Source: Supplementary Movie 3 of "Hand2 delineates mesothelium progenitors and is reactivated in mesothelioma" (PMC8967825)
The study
The authors ask which cells of the early lateral plate mesoderm (LPM), a band of tissue at the edge of the early embryo, give rise to the mesothelium, the thin layers that line body cavities and cover internal organs. They use reporter fish, light sheet imaging, single-cell RNA sequencing and mutants.

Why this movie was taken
It is part of the long-term description of normal embryos. A live embryo carrying hand2:EGFP, a reporter for the transcription factor gene hand2, was imaged by light sheet microscopy from four angles, which were fused into a 3D rendering. The reporter was already known to be active in LPM, heart, pharyngeal arches and pectoral fins. EGFP is in false colour, apparently dark purple (weak) to yellow-white (strong). Split screen: the large top panel appears to be a lateral view, bottom left a more rostral view and bottom right a dorsal view; the panels are not labelled. The printed clock runs from 18 to 82 hours post-fertilization (hpf); stacks were taken every 20 min. No scale is given.

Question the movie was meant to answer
Where are the hand2:EGFP cells, and how do their positions and distribution change over this period?

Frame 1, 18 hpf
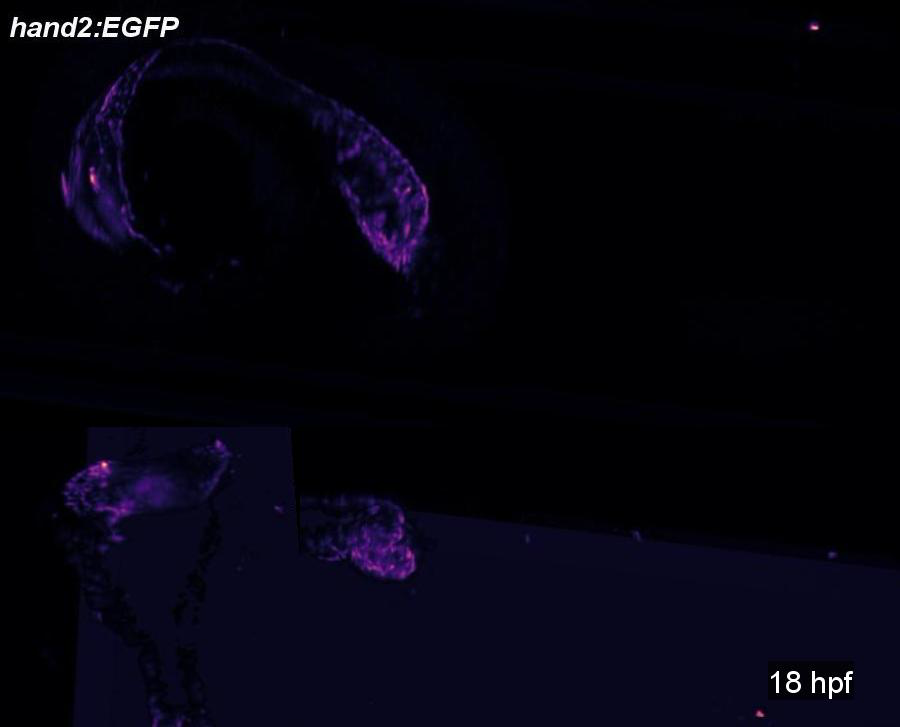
The embryo is still curled around its yolk, with its LPM on each flank between the somites and the yolk. From other work, this mesoderm contributes to heart, vessels, blood, kidney, pectoral fins and mesothelium. Hand2 is a transcription factor needed for heart and fin development, and it is active in the outer LPM. Mesothelial precursors probably lie among these cells, since the LPM normally splits into two layers that enclose the body cavity. EGFP reports where the hand2 reporter has been active, and because the protein is stable it can persist in descendants. The movie will follow where those cells go, but it cannot by itself trace single lineages or prove mesothelial fate.

At 18 hpf anterior LPM curves beneath the head against the front of the yolk, with one bright focus on each side, possibly pharyngeal precursors. In the rostral view a broad, dim domain bridges the midline between these lobes. Its place and timing fit heart precursors, which in other work meet at the midline as a cardiac cone before making a tube (PMC10560569). Posterior LPM forms a mesh over the tapering caudal yolk, joined to the anterior lobes by a faint band along each flank. A thin line and a few single cells lie over the yolk beneath the head; they could be spreading LPM or early blood cells. No fin bud stands out yet.

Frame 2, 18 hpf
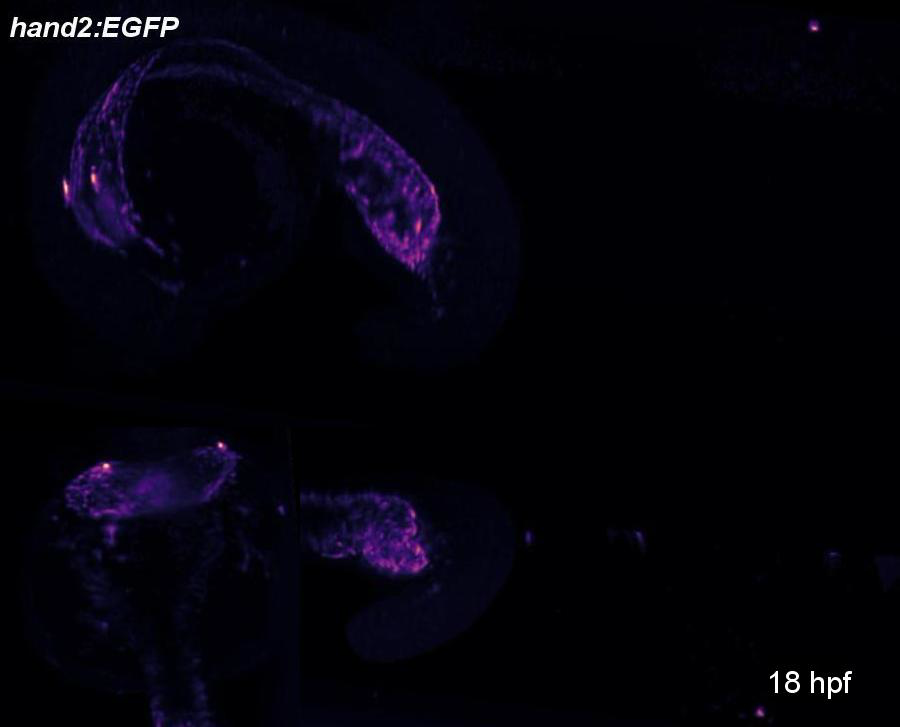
The hand2:EGFP pattern is still in place, which fits a single imaging step of about 20 minutes. The faint body outline now shows the tail curling well beyond the tapering mesh, so the posterior hand2 domain ends far short of the tail tip, perhaps near the future cloaca. The tail itself is almost unlabelled apart from a thin thread of signal. The two anterior foci and the dim midline domain keep their positions, so the presumed heart and pharyngeal fields do not visibly rearrange over this step.

The posterior cells reach slightly farther toward the tail, and the trunk band linking them to the anterior lobes is easier to follow. Body elongation probably carries these cells caudally, though a small shift of the embryo would look similar. The background level drops between the two frames, so I would not read overall brightness as induction.

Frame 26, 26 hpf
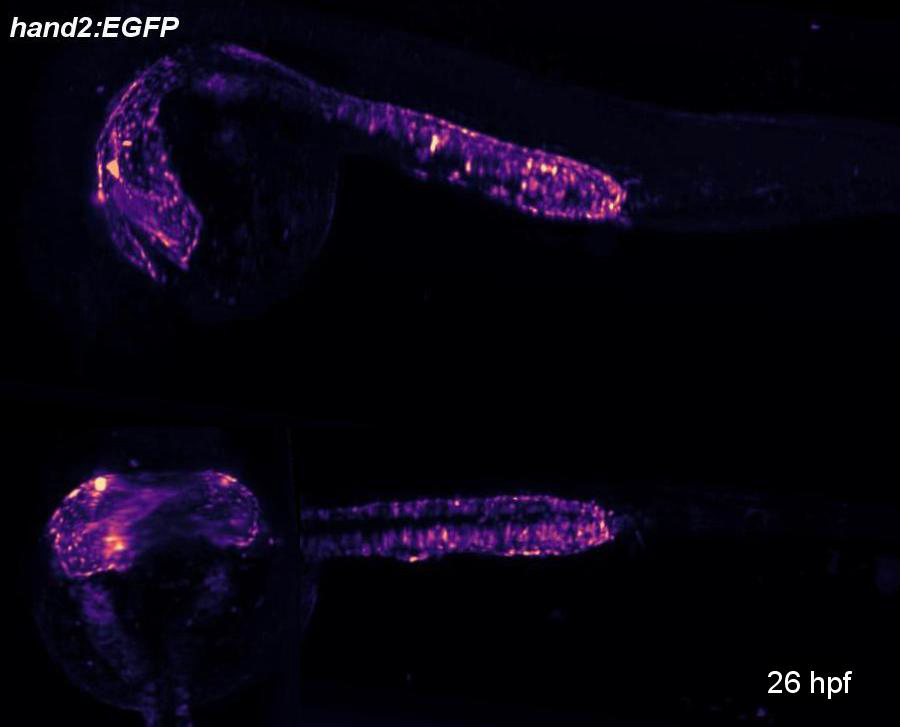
The trunk LPM is extending with the body and closing around the yolk extension as a sleeve. As the tail uncurls, the end of the hand2 domain moves caudally, quickly until about 22 hpf and then at less than half that rate, and the broad mesh becomes a long, narrow sheath. Its sharp end, with the tail beyond almost unlabelled, supports a boundary near the cloaca. Cells now lie along both flanks and the ventral edge, many as dorsoventral streaks, probably because they spread around the yolk while axial growth stretches the tissue. Body-cavity lining is expected there, but position does not prove mesothelial fate.

Anteriorly, the heart probably changes from cone to tube: from about 22 hpf the dim midline domain tilts into an oblique band ending under a bright patch on one side. In other work the tube jogs leftward by 28 hpf (PMC8354640); the views are unlabelled, so I cannot assign the side. The lateral lobes widen over the yolk as dotted sheets with sharp edges. Ahead of them, loose cells scatter singly; in a companion movie drl:mCherry-positive cells scatter there too, so some may be early blood cells. Paired faint patches condense behind the head, probably the pectoral fin fields.

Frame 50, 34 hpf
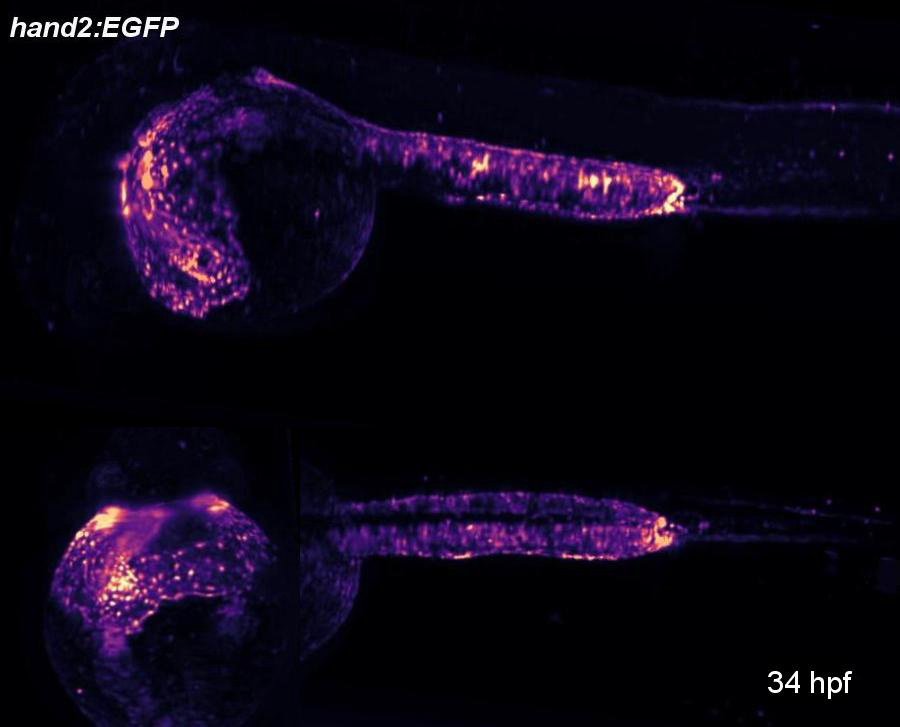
Anterior LPM is closing over the front of the yolk as a continuous sheet, probably building the pericardial lining around the heart. At 26 hpf the left and right lobes are separate in the rostral view; between about 29 and 30 hpf a sharp labelled edge bridges the gap, then advances over the yolk more slowly. Well-spaced bright spots in a dim layer suggest thin, flattened cells, as in a mesothelium, though shape and position do not prove fate. Crawling or growth and stretch could drive its advance.

The oblique band ending in the off-midline patch persists, and laterally the patch becomes a ring around a dark centre, supporting a heart tube with a lumen. A small dorsal point behind the head is probably a pectoral fin bud starting to protrude.

In the trunk, the sheath keeps its boundary, while signal concentrates at its tip, perhaps as cells gather or raise hand2 activity near the cloaca. Most of its apparent caudal shift matches displacement of the whole embryo.

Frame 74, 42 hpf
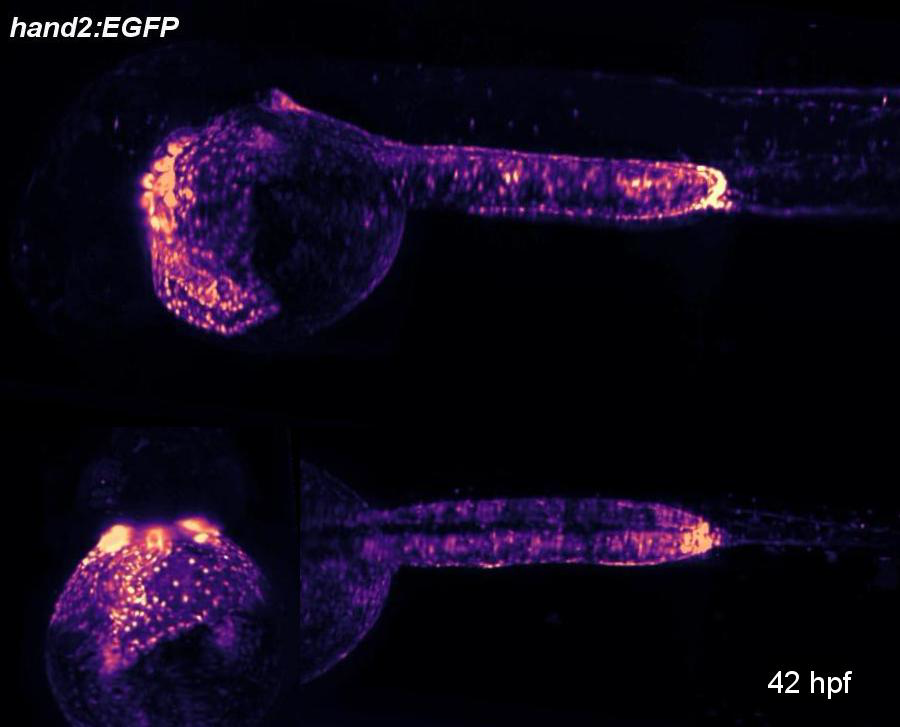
The anterior LPM shifts from spreading to organizing. Once the embryo's drift is discounted, the sheet's ventral margin over the yolk barely advances. Labelled cells instead fill the dark gap behind it, below the head, by about 38 hpf, leaving a continuous, sparsely nucleated-looking layer around the heart. That fits a pericardial lining, although changing head posture could also narrow the gap.

In the lateral view, the heart's ring becomes a longer, flattened outline, probably as the tube elongates and begins looping. By 41 hpf a strand runs from it toward the midline, and at 42 hpf a small ring lies between the paired anterior patches, possibly the outflow tract. Beneath the head, signal gathers into rounded clumps, probably pharyngeal arch mesenchyme. The pectoral fin bud becomes more pointed, consistent with outgrowth.

The trunk sheath lengthens modestly, and its bright tip resolves into a smooth crescent that keeps the caudal boundary, suggesting cells organizing around the end of the gut or cloaca. Faint mottling over the yolk could be spreading cells or background.

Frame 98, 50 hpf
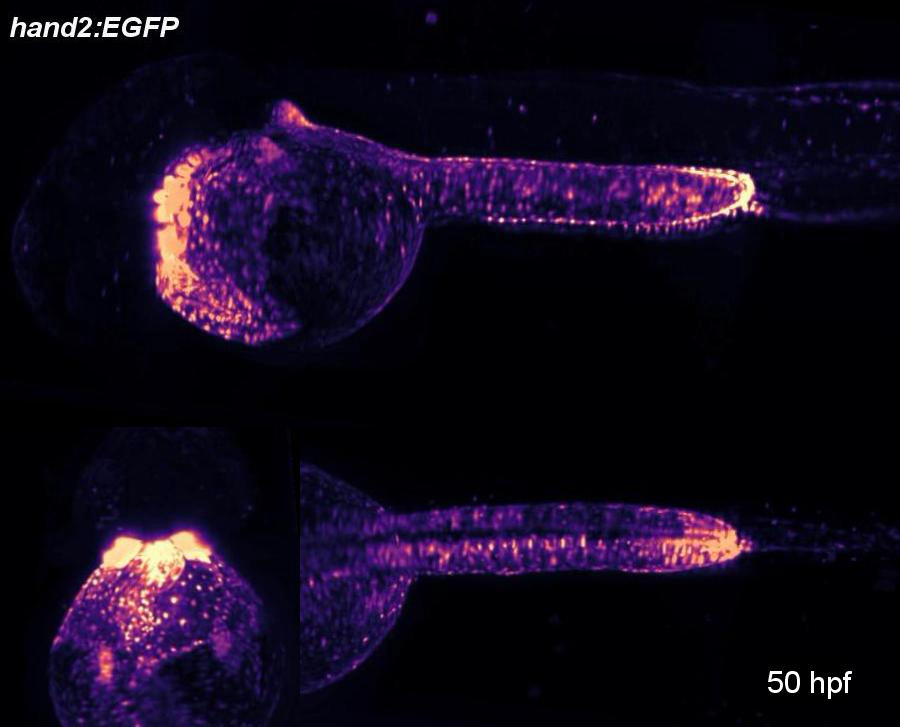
The hand2 lineages are now moving from coverage to organ building. The rounded clumps beneath the head enlarge, brighten and nearly merge, probably as arch mesenchyme grows and raises hand2 activity, although EGFP accumulation and saturation could exaggerate it. Between them the heart is probably looping: by about 46 hpf its upper arm arcs across the midline to the other side and then brightens into a dome, while a densely spotted field, perhaps atrium under pericardium, stays on the original side. In other work looping and chamber ballooning finish around 55 hpf (PMC8354640). The pectoral fin bud thickens from a point into a rounded knob, consistent with mesenchymal outgrowth.

The pericardial margin barely advances beyond embryo drift. More sparse spots appear over the rear and side of the yolk; this favours spreading cells over background, though rising reporter level could also reveal cells already there.

Along the trunk, the ventral edge becomes a regular row of spots, and from about 45 to 46 hpf its caudal part sends out short ventral projections. In other work LPM-derived mesenchyme is already migrating into the preanal fin fold at 40 to 48 hpf and carries hand2:EGFP (PMC10266977), so these are probably fin-fold cells. A dark midline seam sharpens dorsally, suggesting cells ordering around gut and body cavity.

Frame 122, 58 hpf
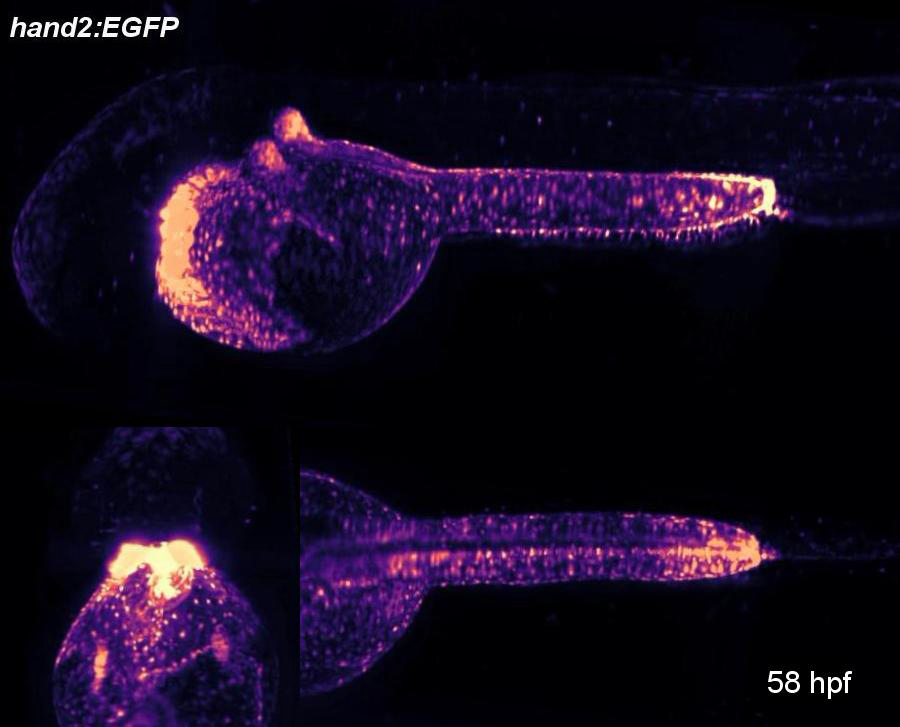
The hand2:EGFP lineages are now mainly refining structures in place, and limb outgrowth is the clearest change. The dorsal fin knob becomes rounder on a narrower base, while the faint lateral patch just in front of it bulges into a second knob. With paired labelled patches in the rostral view, these are probably the left and right pectoral fins, their mesenchyme growing inside an epidermal cover.

The pharyngeal clumps merge into an almost continuous band, consistent with arch growth and compaction, though saturation hides cell borders. Below it a curved labelled wall now bounds a paler, rounded chamber beside the bright midline core, probably the ventricle ballooning as looping finishes.

The pericardial margin stays nearly fixed. From about 52 hpf a thin labelled streak runs from it, near the fin base, across the flank of the yolk. In a companion movie, drl:mCherry-labelled blood sweeps from the fin base over this part of the yolk, so the streak may follow a border of the common cardinal vein. Sparse cells become more numerous over the rear and upper yolk, further favouring spreading.

The trunk sheath barely lengthens and its end becomes blunter. Its ventral projections lengthen caudally and appear progressively farther forward, consistent with mesenchyme entering more of the preanal fin fold.

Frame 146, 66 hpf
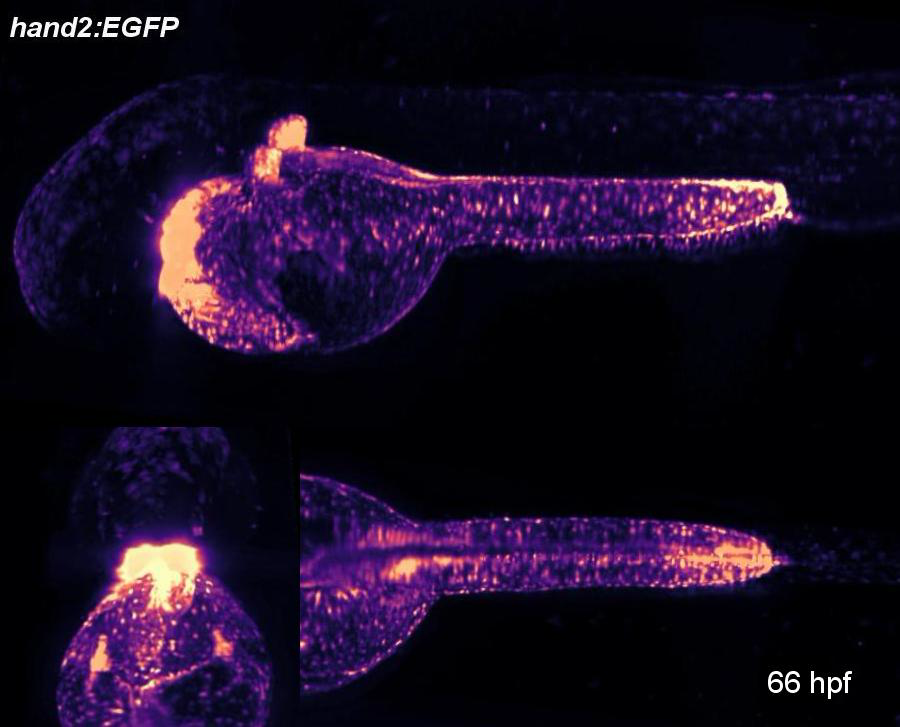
The hand2:EGFP lineages keep growing their organs in place while the thin layer over the yolk fills in. Both pectoral fin knobs become brighter and blockier, consistent with mesenchymal outgrowth and flattening into a paddle. The pharyngeal lobes draw together into one squared block across the midline, probably as the arches grow and compact, though saturation hides internal boundaries. Beneath it the curved wall of the probable ventricle persists.

Labelled cells become denser over the rear and upper yolk, and the dark area behind the nearly fixed pericardial margin loses about a quarter of its size. Spreading or proliferation could explain this, as could rising EGFP. The streak now borders that area and breaks into separate cells. In a companion embryo the common cardinal vein's blood occupies this region, so the hand2 layer may be filling in along the vein.

Where the yolk narrows, signal beside the midline condenses into an uneven patch, possibly mesenchyme or peritoneum around the gut. There the peaks of the paired bands also lie closer together than at 58 hpf, which fits medial movement, although brightening of medial cells would look similar. The trunk sheath changes little in length, but its ventral fringe lengthens and now runs along most of the yolk extension, as expected for preanal fin-fold mesenchyme.

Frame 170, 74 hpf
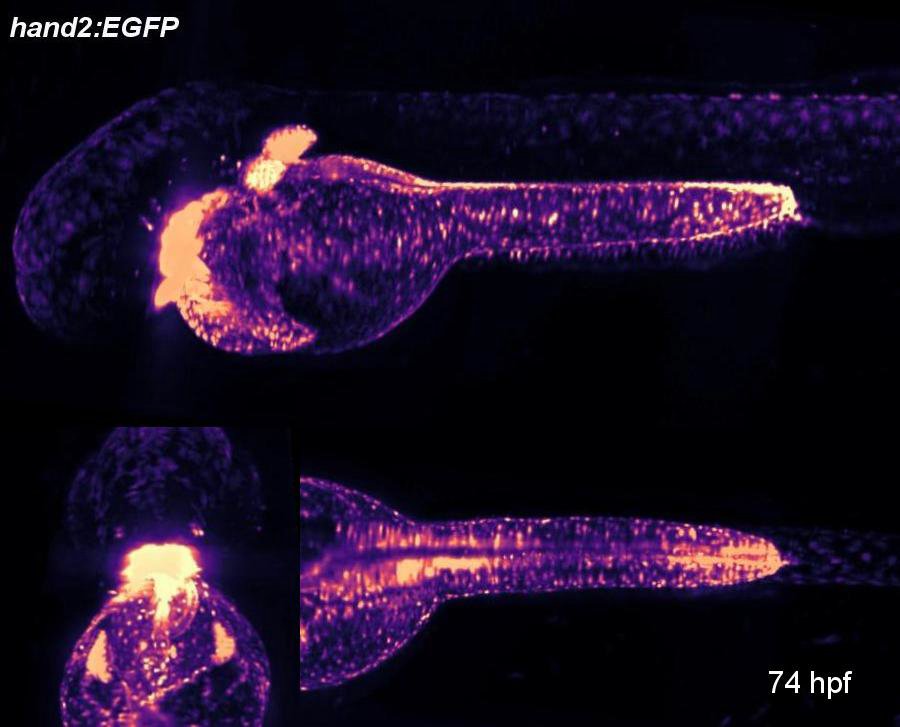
The hand2:EGFP organs are now changing shape more than place. Beneath the head, the ventral end of the pharyngeal block sends out a blunt point, visible by about 69 to 70 hpf and then slowly enlarging, probably anterior arch mesenchyme pushing the lower jaw forward. Below it, a thin rounded wall around a paler interior stands out on one side of a bright midline core, probably the ventricle beside its outflow. Both pectoral fins change from blocks to longer, caudally swept paddles and look broader in the rostral view, fitting continued outgrowth, though changing posture could add to the tilt.

Beside the trunk midline, the uneven patch extends caudally into an elongated strip, and a weaker partner brightens on the other side of the seam. In zebrafish the foregut loops left, so unequal gut-associated mesoderm or peritoneum is a reasonable guess, although reporter accumulation could lengthen the strips without movement.

The pericardial margin sharpens but hardly advances. The dark yolk area behind it shrinks by about another third as spots appear inside it, so covering continues. The trunk boundary holds and the ventral fringe becomes clearer, further supporting fin-fold mesenchyme. Rising mottling over the body is probably background, not new hand2 activity.

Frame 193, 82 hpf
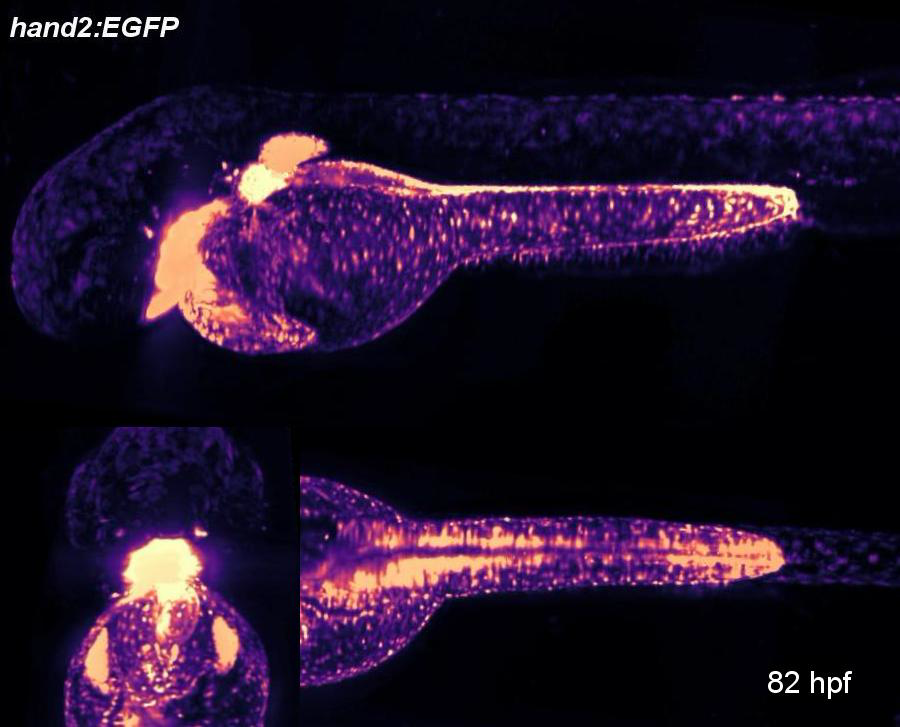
The hand2:EGFP bands around the probable gut keep extending from both ends of the trunk but do not yet meet at full strength. The anterior strips, now strong on both sides of the dark seam, reach farther caudally, and the caudal patch brightens at the same boundary. The middle third gains only modest signal and stays clearly weaker on both sides. A caudally moving front of cells or progressive reporter accumulation in resident cells could explain this. Visceral peritoneum, gut mesenchyme or smooth muscle are likely; enteric neurons, which also express hand2, could contribute.

The jaw process grows steadily into a forward-pointing wedge, consistent with arch outgrowth. The thin-walled probable ventricle remains recognizable below the pharyngeal block. The pectoral fins become rounder, broader paddles, partly perhaps through posture.

The pericardial margin becomes more uneven in the rostral view but hardly advances. On the flank, the dark area behind it shrinks by about another third, leaving a narrow, sparsely labelled strip, so the layer over the yolk is nearly continuous, allowing for rising EGFP. Thin, spaced cells cover yolk and trunk, where mesothelium would be expected, but their fate remains unproven here.

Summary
The hand2:EGFP LPM converts paired flank bands into coverings and organ mesenchyme. At 18 hpf, weakly labelled cells lie beside the yolk and a dim domain, probably the cardiac cone, bridges the midline. By 26 hpf this has tilted into a probable heart tube, and trunk cells form a sheath around the yolk extension. Between about 29 and 30 hpf, the anterior lobes join in a sheet over the front yolk, probably pericardial lining; its margin nearly stops by 42 hpf. The heart arm crosses the midline by about 46 hpf and a rounded chamber is visible from 58 to 82 hpf. From 42 to 66 hpf, probable pharyngeal mesenchyme merges into a bright block and the fin buds grow out; by 82 hpf there are paddles and a forward jaw wedge. Sparse cells increasingly cover the yolk, while paired bands, probably around the gut, extend from both trunk ends and stay weaker in the middle at 82 hpf. Spreading, growth and axial stretch probably cooperate, but stable EGFP and saturation mean brightness does not measure current hand2 activity.

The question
The movie answers clearly at tissue scale and partly at cell scale. hand2:EGFP cells begin as bilateral LPM (18 hpf), enclose the yolk extension (26 hpf) and cover the front yolk (34 hpf). They later occupy the probable pericardial layer, heart, pharynx, fins and preanal fin fold (50 and 66 hpf), and two paramidline trunk bands (82 hpf). Thin, scattered cells over yolk and trunk lie where parietal peritoneum is expected, and the anterior bands, whose peaks draw together between 50 and 66 hpf, lie where visceral peritoneum is expected. This supports a hand2-positive LPM origin. In the companion movie at 72 hpf, hand2 mutants leave parts of the yolk uncovered and lack the clear paired bands of their sibling, so hand2 probably helps these cells spread. Cells are not tracked here, so migration, division and new reporter activity cannot be separated, and mesothelial fate is not shown.

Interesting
First, the trunk domain keeps a sharp caudal end, near the probable cloaca, from 26 to 82 hpf. This could mark a regional limit to hand2 activity or a physical barrier. I am confident of the boundary, not its cause; photoconverting cells beside it and labelling hand2 transcripts and cloaca would help.

Second, the front-yolk margin nearly stalls after 42 hpf, while the dark area behind it shrinks by more than half between 58 and 82 hpf. In a companion embryo blood in the probable common cardinal vein crosses this region, so the vein may separate pericardial cells from those spreading over the rear yolk. Confidence is moderate, since rising EGFP could mimic arrival. Imaging hand2 cells with a vessel marker, tracking them and altering vein width would test it.

Third, the ventral trunk row gains projections from about 45 to 46 hpf, first caudally, which become a fringe along the yolk extension. They are very probably preanal fin-fold mesenchyme, which other work shows is LPM-derived and hand2:EGFP-positive (PMC10266977). What remains open is why entry starts caudally; photoconverting the posterior and middle sheath separately would show whether cells spread forward or enter locally.

